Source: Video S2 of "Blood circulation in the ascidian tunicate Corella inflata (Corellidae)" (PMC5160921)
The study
The author follows blood through the relatively transparent body of living Corella inflata, a marine filter feeder with a tubular heart, using stained blood cells in some animals and injected fluorescent dextran in others.

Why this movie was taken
It is a closer view of the heart region, meant to document movement of the inner (myocardial) heart tube. The animal is wild-collected and intact, pinned in seawater, with no surgery. It was stained by 10 min immersion in 0.1% neutral red, a relatively non-specific red stain used here to make blood cells visible; other tissues stain too. Single panel, colour, through a stereomicroscope. By the paper's matching figure, ventral is up and anterior is left; the field holds the anterior (ventral) half of the heart, the vessel joining it to the right side of the branchial basket (the filter-feeding net support), and the viscera at upper right. Nothing is labelled in the frames, and the small dark round spots are not identified. Videos were analysed at 30 frames per second; no clock or scale bar is shown in the frames.

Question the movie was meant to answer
How does the inner heart tube move, if at all, and does its shape or movement differ along its length?

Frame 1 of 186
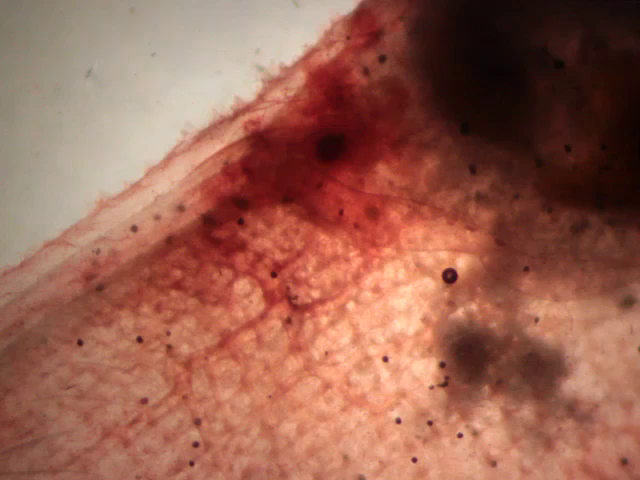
The heart of *Corella* is a tube within a tube: a thin, contractile myocardium lies inside a fluid-filled pericardium. In *Ciona*, a related ascidian, the myocardium is a single layer continuous with the pericardium along a seam, the raphe, and has no endothelial lining; its contraction waves are peristaltic and can reverse direction (PMC5023151). The movie asks whether the inner tube also shifts or twists as it pumps, and whether it behaves differently along its length, perhaps because the raphe tethers one side.

Here tissue and blood cells that have taken up neutral red are densest near the ventral body margin, where the heart's anterior end probably meets the branchial vessel. From there two fine lines, probably the ventral and dorsal walls of the tube, run posteriorly to a narrow waist beside the viscera, and a second, fainter stretch continues beyond it. Two small dark bodies sit along the ventral wall at the waist. The stain thins partway along while the walls run on without narrowing, so that stain border is probably not a constriction. Stained branching channels cross the paler meshwork, consistent with blood spaces around the basket. One frame cannot reveal beat phase or flow direction.

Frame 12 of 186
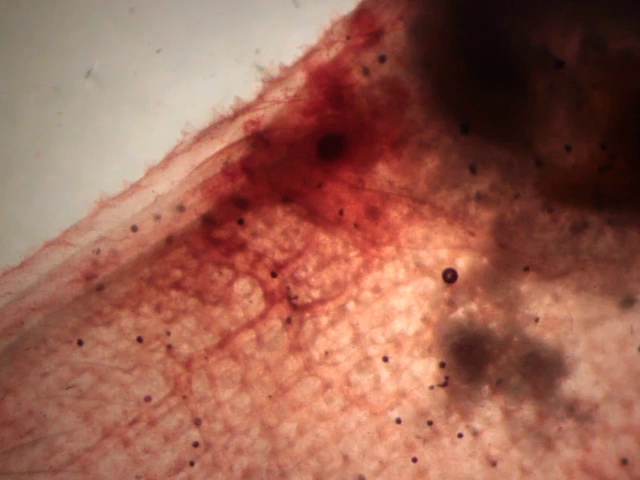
A contraction is travelling along the inner heart tube toward the branchial vessel. It is already drawing in the dorsal wall at the far posterior end beneath the viscera, and over about a third of a second this indentation moves anteriorly through the whole posterior stretch to the waist. By the end a dark, wavy fold hangs in the posterior stretch, probably myocardium gathered as its lumen closes, with paler background exposed where the dorsal wall used to lie. The body wall and basket meshwork hold still, so this is the heart's own movement rather than the animal shifting.

Ahead of the wave, the anterior stretch keeps its shape except that its ventral line moves slightly ventrally, as expected if displaced blood is filling it. In the last few frames the dark body on the ventral wall at the waist starts to move dorsally, toward the lumen, so closure is reaching that point. The dense stain around the anterior end shows no flow that can be read.

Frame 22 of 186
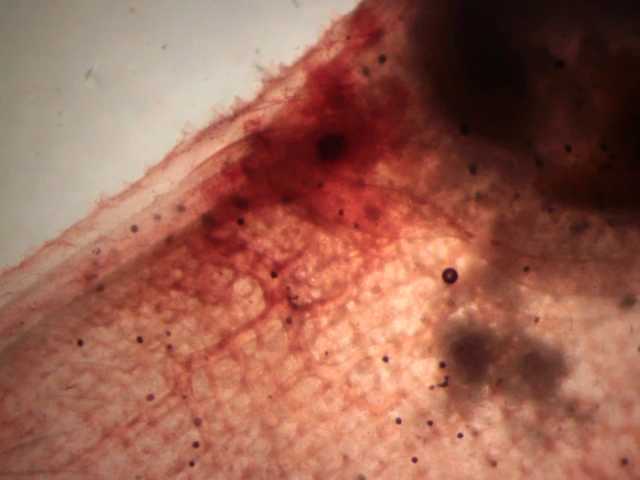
The inner heart tube is closing at the waist while the stretch in front of it distends. The two walls approach until the gap between them is less than half its resting width, and the dark bodies on the ventral wall move with it, first dorsally into the tube and then a little anteriorly. Just anterior to the waist the dorsal wall arches ventrally by more than a third of the tube's width, exposing pale background, and the opposite wall darkens and thickens as a folding myocardium would. Both sides move, so neither is simply an anchored wall.

Farther anterior, the ventral line bows ventrally. Blood pushed ahead of the closure probably distends this stretch, although the whole tube may also be swinging sideways. Behind the waist, the posterior stretch begins to reopen as its dorsal wall returns. Closure ahead and recovery behind are the signature of peristalsis toward the branchial vessel. The advance slows here, since the wave has stayed near the waist for about a third of a second after crossing the longer posterior stretch in about the same time.

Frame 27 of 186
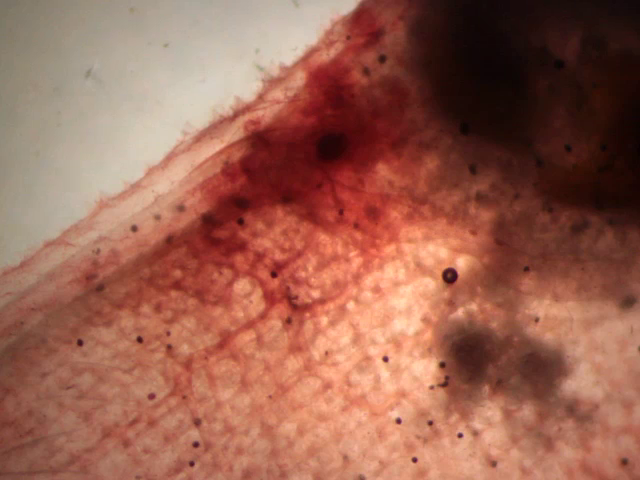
The contraction has left the waist and jumped forward into the anterior part of the inner heart tube. Over about a sixth of a second, the waist reopens: the dark bodies on the ventral wall move back toward their starting places and the gathered fold beside them fades. The ventral line farther anterior, bowed out a moment ago, falls back dorsally. In the last two frames a sharp line appears obliquely across the tube beside the large dark round body in the densest stain, probably a fold of myocardium as the lumen there starts to close. The surrounding basket stays still.

This continues the posterior-to-anterior order seen from the start, so one wave is running toward the branchial vessel rather than a new beat starting anteriorly. The slow hold at the waist followed by this quick release suggests that blood stored in the distended stretch is being expelled. The slant suggests wringing rather than a simple ring. In *Ciona*, myofilaments lie at 60 to 70° to the raphe, giving a slight spiral (PMC5023151), but a fold alone does not prove rotation.

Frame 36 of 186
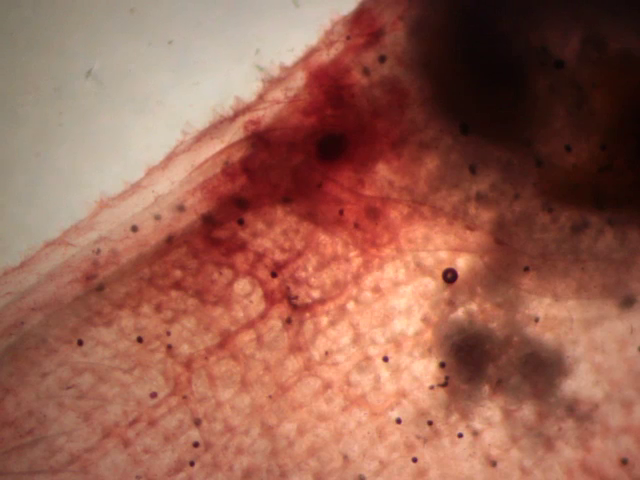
The contraction is running out through the anterior end of the inner heart tube, toward the branchial vessel. Over about the first tenth of a second the crease darkens, the dorsal wall beside it is pulled strongly ventrally, and a second, slanting branch appears. The narrowest point then moves anteriorly from the crease toward the tube's end. At the same time that end, hidden until now in the dense stain, pulls back posteriorly by roughly half the tube's width, so the myocardium shortens as well as narrows.

Behind the wave, the stretch between crease and waist returns to its resting outline within about a tenth of a second, and its dorsal edge becomes a distinct straight line again, probably because that myocardium has relaxed and is refilling. By the end only a shallow fold, nearly lengthwise, remains beside the ventral line. The branchial basket and nearby dark spots stay still, so the withdrawal belongs to the tube. Obliquely arranged myofibrils could wring the wall and redirect its fold, but a slack wall buckling along a new line could look the same.

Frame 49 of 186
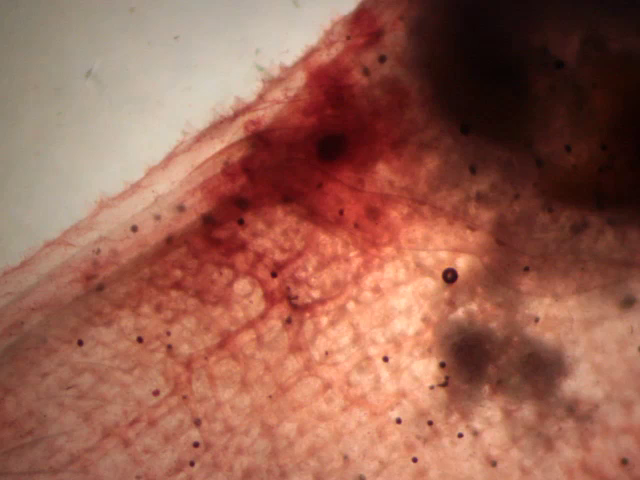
The anterior inner heart tube is relaxing and refilling, while the next contraction starts at the other end of the field. Over about 0.4 s the tube's anterior end slides back out toward the branchial vessel, recovering the length it lost. The lengthwise fold opens and the ventral line becomes a single smooth curve. Faint stained texture within the tube drifts anteriorly, more than the surrounding tissue does. This may be blood cells entering behind the wave, although a wall being stretched back out would carry its own texture the same way.

In roughly the last sixth of a second, the dorsal wall at the far posterior end beneath the viscera begins to move ventrally. A second wave is therefore entering as the first finishes, so relaxation anteriorly and contraction posteriorly overlap. The direction is again toward the branchial vessel. A slack, emptying myocardium would wrinkle, and returning blood would press it smooth, though elastic recoil could do the same.

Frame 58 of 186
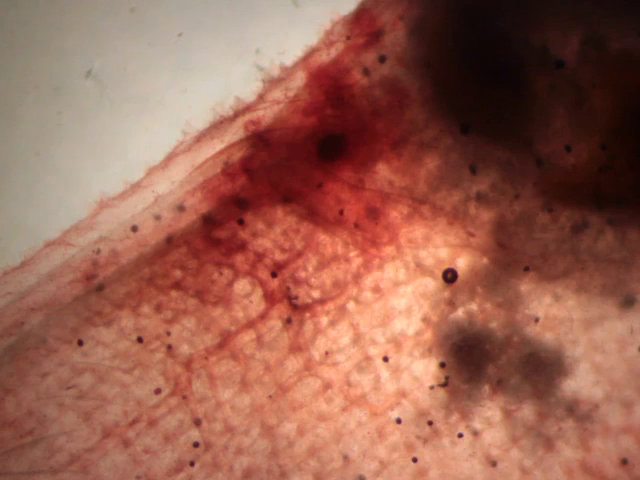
The second contraction is crossing the posterior stretch of the inner heart tube toward the waist. Over about 0.3 s the indentation of the dorsal wall moves anteriorly beneath the viscera, and a dark wavy fold follows it, as in the first beat. By the end the front has reached the waist: the dark body on the ventral wall starts moving dorsally, and the straight dorsal edge just anterior to it loses contrast and begins to curve ventrally.

Ahead of the front the tube fills. The dorsal wall near the waist first bulges very slightly dorsally, and the ventral line farther anterior shifts slowly ventrally. Displaced blood distending a relaxed myocardium would produce both. The fold beneath the viscera can be followed from one position to the next, so the direction of the wave is seen here rather than inferred: posterior to anterior. The basket channels keep their positions, and the tube's anterior end stays extended, not yet reached by this beat.

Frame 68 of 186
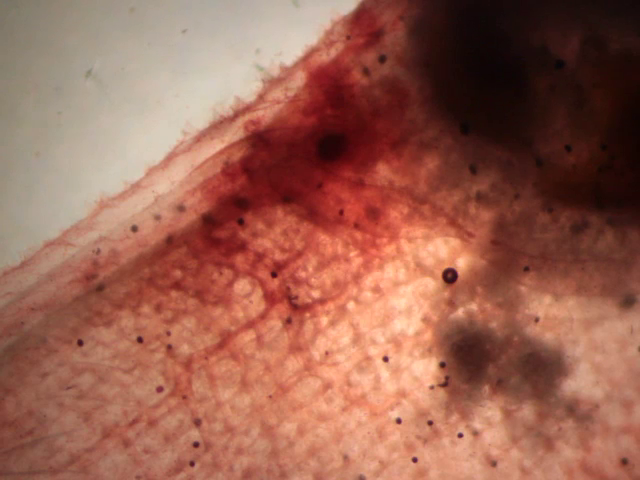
The inner heart tube is holding a contraction at its waist while the stretch in front is loaded with blood. Early in the interval the two walls at the waist close to less than half their resting separation, and they stay close for most of the remaining third of a second. The dorsal wall anterior to the waist is drawn ventrally into an arch, and the opposite wall gathers into a dark, thick fold. The wall bodies trace the same path as before, dorsally and then slightly anteriorly. The basket stays still.

Farther anterior the ventral line bows out by about a fifth of the tube's width. Fluid pushed from the closing segment would distend the compliant segment ahead in this way; because the dorsal side moves ventrally too, part of it may be a sideways swing of the whole tube. Behind the waist, the posterior stretch is returning to its resting outline. The same configuration appeared near frame 22, so it recurs about every 1.5 s. The slow hold sets this region apart from the posterior stretch, where the wave passed steadily.

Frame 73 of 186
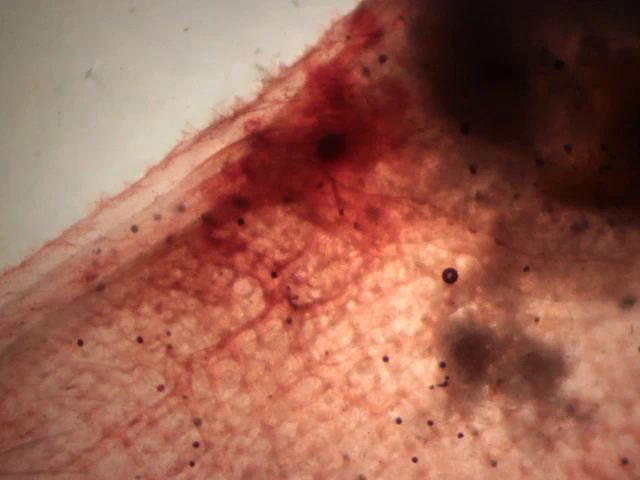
The inner heart tube releases its waist and closes near its anterior end almost together. Within about a sixth of a second the gathered fold beside the waist breaks up, and a faint oblique band, probably the trailing edge of the contraction, sweeps anteriorly through the stretch between. As it moves, the bowed ventral line falls back dorsally and a steep crease appears across the tube beside the large dark round body. The dorsal wall next to the crease begins to be pulled in, and the tube's anterior end just starts to withdraw posteriorly.

The order repeats the first beat about 1.5 s earlier, so this is a regular part of the cycle. Band and crease slant the same way, each lying farther anterior on its ventral side. A contraction front tilted by oblique myofibrils would produce such a slant, and this is better support for wringing than the crease alone. The moving band also shows part of the wave sliding forward, although the crease itself appears in place, perhaps where the tube buckles most easily.

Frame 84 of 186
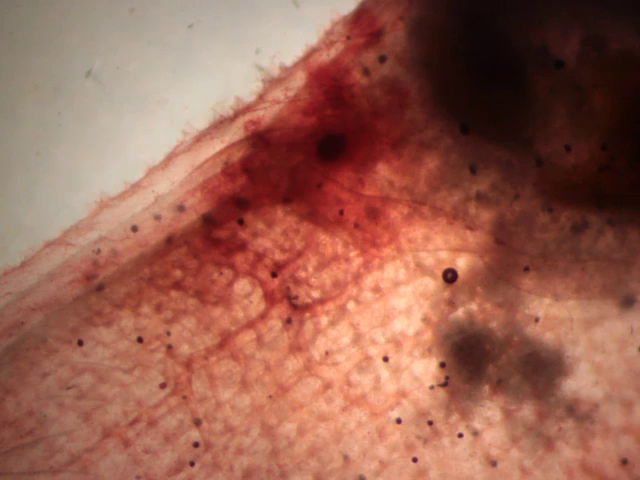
The second contraction is finishing at the anterior end of the inner heart tube. The steep crease beside the large dark round body deepens for about a tenth of a second as the wall there closes from both sides. It branches, and the narrowest part then moves anteriorly toward the tube's end. Meanwhile that end withdraws posteriorly by about half the tube's width. It reaches its shortest at about 0.3 s and then starts to advance again. The emptying myocardium therefore shortens along its axis as well as narrowing.

Behind it, the stretch back to the waist has regained its resting outline within the first tenth of a second, with a straight dorsal edge and reopened waist, so relaxation follows the wave from posterior to anterior. By the end only shallow folds remain, lying nearly along the tube. The passage from steep crease through branching to lengthwise folds repeats the first beat. It fits a wall that wrings and unwinds, but successive folds and simple buckling in a shortening tube could give the same sequence.

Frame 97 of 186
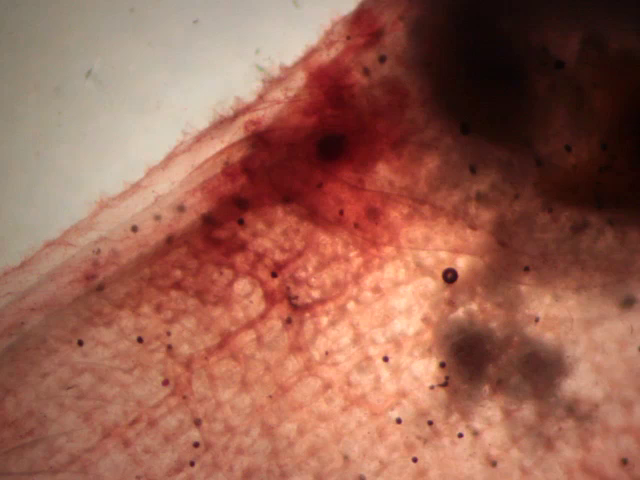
The anterior inner heart tube is refilling, but the heart as a whole is not at rest. Over about 0.4 s the anterior end re-extends toward the branchial vessel, the last shallow fold smooths into one gently curved line, and the ventral line begins to shift ventrally. Faint stained texture inside the tube drifts anteriorly beyond anything seen in the tissue around it. That probably includes blood cells flowing in behind the previous wave, though some could be the wall being drawn back out.

From the first tenth of a second or so, a third contraction enters at the far posterior end beneath the viscera. The dorsal wall there moves ventrally, and by the end the indentation has travelled through most of the posterior stretch. A quiet anterior tube thus marks the time when the wave is elsewhere. Since a new wave sets out as the anterior end is still recovering, some part of the tube is contracting for nearly the whole cycle. In a valveless heart that would help keep blood from running backward. The basket channels stay still.

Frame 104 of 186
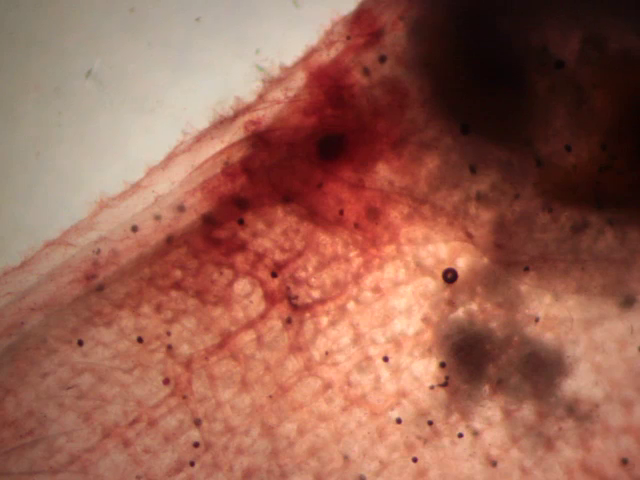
The third contraction is passing from the posterior stretch of the inner heart tube into the waist. Within about a tenth of a second, the dorsal wall beneath the viscera bends into a wavy fold, and a straighter line lying more ventrally replaces it as the lumen closes. The front then reaches the waist. There the bodies on the ventral wall move dorsally, and the previously straight dorsal edge just anterior becomes an arch convex ventrally, much as it did near frame 58, about 1.5 s earlier.

This arch is a wall being drawn into the tube, with pale background showing where it used to lie. The filling shows instead on the other side, where the ventral line farther anterior is bowing outward. Contraction and distension therefore sit next to each other along the tube, as expected when a closing segment pushes blood into a relaxed one.

The anterior end remains fully extended, the basket channels stay still, and no steep crease has formed beside the large dark round body, so the anterior tube lags.

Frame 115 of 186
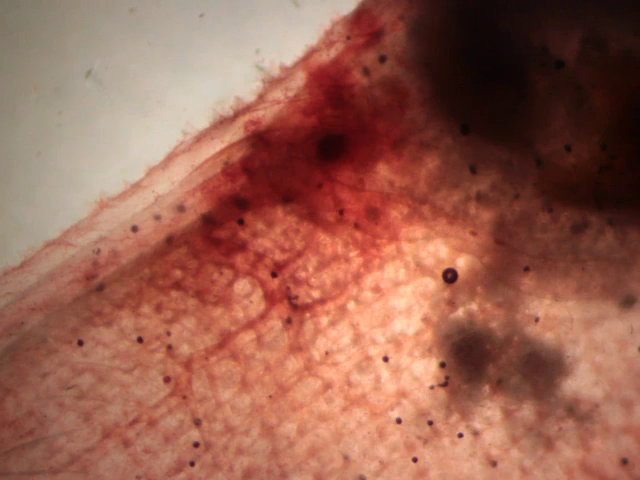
The inner heart tube holds its third contraction at the waist and then passes it forward toward the branchial vessel. For about the first quarter second, the dorsal wall anterior to the waist stays arched ventrally, the opposite wall stays dark and gathered, and the ventral line in front remains bowed outward. Then, within about a tenth of a second, the waist starts to reopen and the fold beside it pales. A faint oblique band advances anteriorly while an oblique crease appears near the dense stain, where the dorsal wall begins to be pulled in.

This beat shows the forward handover directly, in the moving band as well as in the timing of separate folds. The long hold and short release suggest that the distended stretch is loaded first and emptied quickly, though pressure and flow are not measured here. Matching moments in successive beats are about 44 to 46 frames apart, roughly 40 beats per minute, with no sign of reversal so far. The basket channels stay still.

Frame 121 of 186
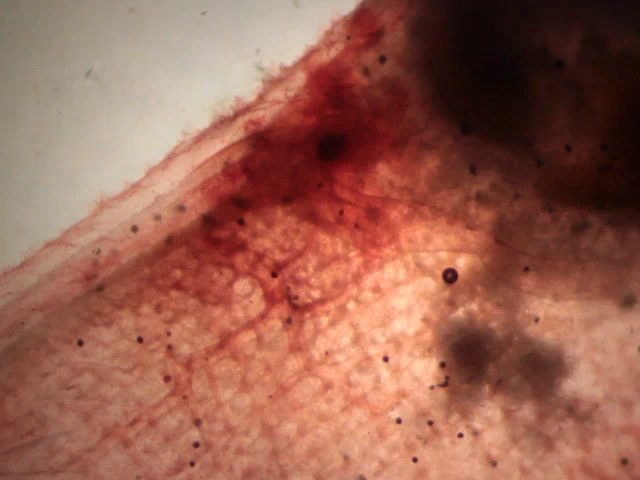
The anterior inner heart tube is at the peak of its third contraction. The oblique crease beside the large dark round body deepens, and within a few hundredths of a second a second, slanting branch spreads from the same root. The dorsal wall beside it is drawn far ventrally, so the lumen there is probably nearly closed. The tube's anterior end withdraws posteriorly through most of the interval, showing that the myocardium shortens as it closes. By the end the steep part is thinning and shifting slightly toward that end.

Because the two branches coexist, the crease does not simply swing round as one rigid mark; the myocardium more likely gathers into successive folds as strain shifts across it. That fits wringing by oblique myofibrils, but also fits a slack wall buckling along a new line, so rotation here remains unproven.

Meanwhile the faint oblique band fades out anteriorly, and the dorsal edge back to the waist returns to its straight resting line within about a tenth of a second, probably refilling behind the wave. The crease follows the last one by about 1.5 s, so rhythm and direction hold.

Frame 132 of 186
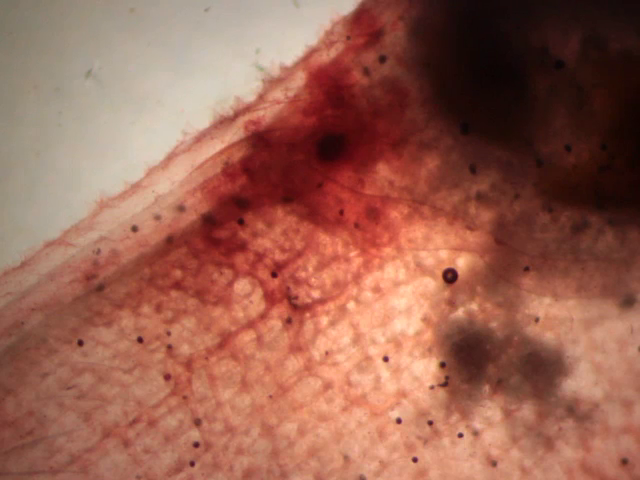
The third contraction reaches the anterior end of the inner heart tube and the myocardium there begins to lengthen again. In the first tenth of a second or so the last narrowing moves into the tube's end, which is then at its shortest. From there the end slides slowly back toward the branchial vessel, and it is still short of its resting place at the close of the interval. The curved fold beside the large dark round body opens into two or three shallow strands that converge toward the viscera and then merge into one gently bowed line.

Withdrawal is faster than re-extension, as expected if active contraction shortens the wall and slower filling or elastic recoil restores it. The same convergence ended the two earlier beats, so the wall follows a repeatable path, probably set by its fibre arrangement or its attachment at the raphe.

Behind it, the waist is open and the dorsal edge barely changes, so that stretch had already recovered. Relaxation again follows the wave from posterior to anterior, while the basket channels remain still.

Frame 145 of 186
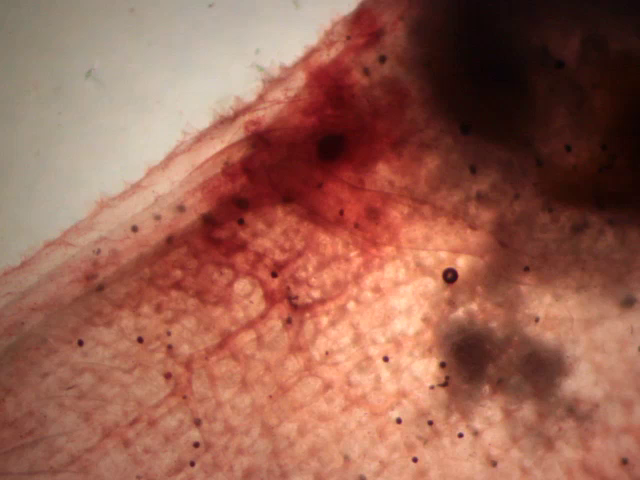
The fourth contraction enters the inner heart tube at its posterior end while the anterior end is still finishing its recovery from the third. Within about the first 0.1 s the dorsal wall at the far posterior end beneath the viscera starts to move ventrally, and over the rest of the interval this indentation travels anteriorly through most of the posterior stretch. The anterior end of the tube meanwhile re-extends to its resting position, reaching it at roughly 0.4 s, with a smooth wall and no crease beside the large dark round body.

Ahead of the front, the ventral line in the anterior stretch begins to bow ventrally and the dorsal wall near the waist shifts slightly dorsally, probably as blood is pushed into the relaxed tube. The same opening preceded the earlier beats by the same interval. This fits a pacemaker at or beyond the posterior end of the part in view; the site itself lies out of the field. The basket channels stay still.

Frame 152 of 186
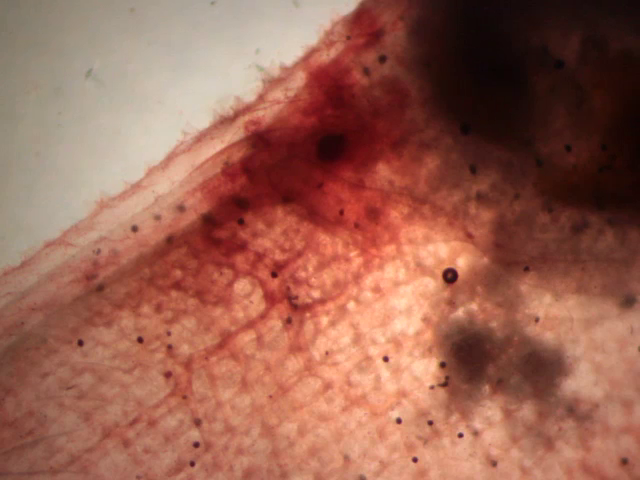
The inner heart tube carries its fourth contraction from the posterior stretch into the waist. Over about a quarter second the dorsal wall beneath the viscera bends into a wavy fold, then lies as a straighter line more ventrally as the lumen closes. The front reaches the waist about halfway through: the bodies on the ventral wall move dorsally, and the dorsal edge just anterior changes from straight to an arch drawn in ventrally. An arch in this sense means narrowing, not filling.

The filling lies ahead, where the ventral line of the anterior stretch bows outward as blood is displaced into it. The same configuration appeared near frames 58 and 104, so the beat repeats every 1.5 to 1.6 s, with no sign of reversal. Along the wall opposite the arch, the line darkens near the waist as folding begins there. The anterior end is fully extended and no crease has formed, so the anterior tube still lags.

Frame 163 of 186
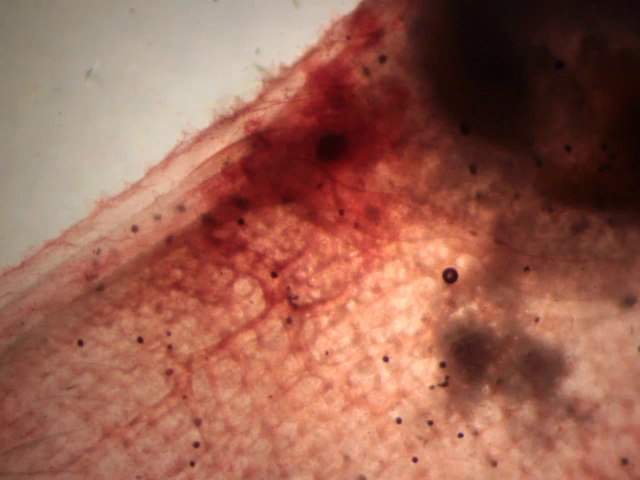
The inner heart tube holds its fourth contraction at the waist, then releases it into the anterior stretch. For about 0.25 s the dorsal wall stays drawn ventrally, the opposite wall is dark and gathered, and the ventral line in front is bowed outward. In roughly the last tenth of a second the waist reopens, the gathered fold pales, and a steep crease appears across the tube below the large dark body. The basket channels stay still.

The wave entered the posterior end of the field about 0.8 s before this crease, so crossing this part of the heart takes more than half of the roughly 1.5 s cycle. Its progress is uneven: steady through the posterior stretch, slow at the waist, then quick. The regions also move differently. Posteriorly the dorsal wall is drawn in as a travelling dent, at the waist both walls converge, the next stretch swings or bulges ventrally, and the anterior wall creases obliquely, perhaps because fibre angle or raphe position differs along the tube.

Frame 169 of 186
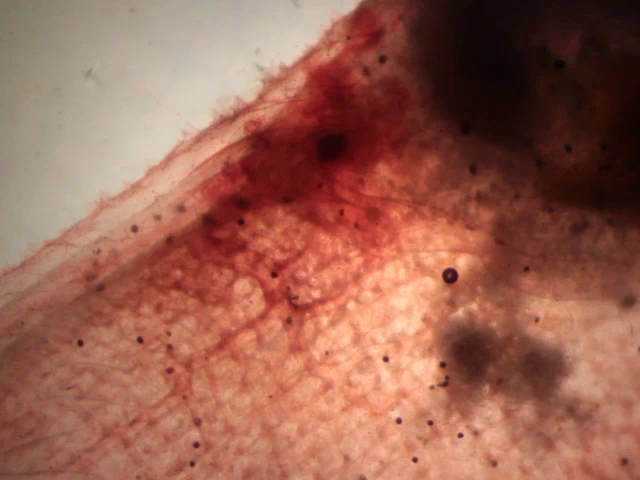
The anterior inner heart tube is at the peak of its fourth contraction and starting to reopen from behind. Over about 0.1 s the steep crease beside the large dark body darkens and curves, the dorsal wall beside it is drawn far ventrally, and a slanting branch spreads from the same root toward the viscera. The tube's anterior end pulls back posteriorly at the same time. By the end the steep part is thinning and has edged toward the branchial vessel, while the slanting folds join the ventral line.

The forward shift of the narrowest part is small, and handover between neighbouring folds could contribute, but it matches the three earlier beats. Wringing by oblique myofibrils and buckling of a slack, shortening wall both still fit.

Meanwhile the waist has reopened, its wall bodies are back near their starting places, and the dorsal edge anterior to it has returned to its resting line, probably because that myocardium has relaxed and is refilling while the anterior end is still contracted. The two are therefore out of phase, and the basket stays still.

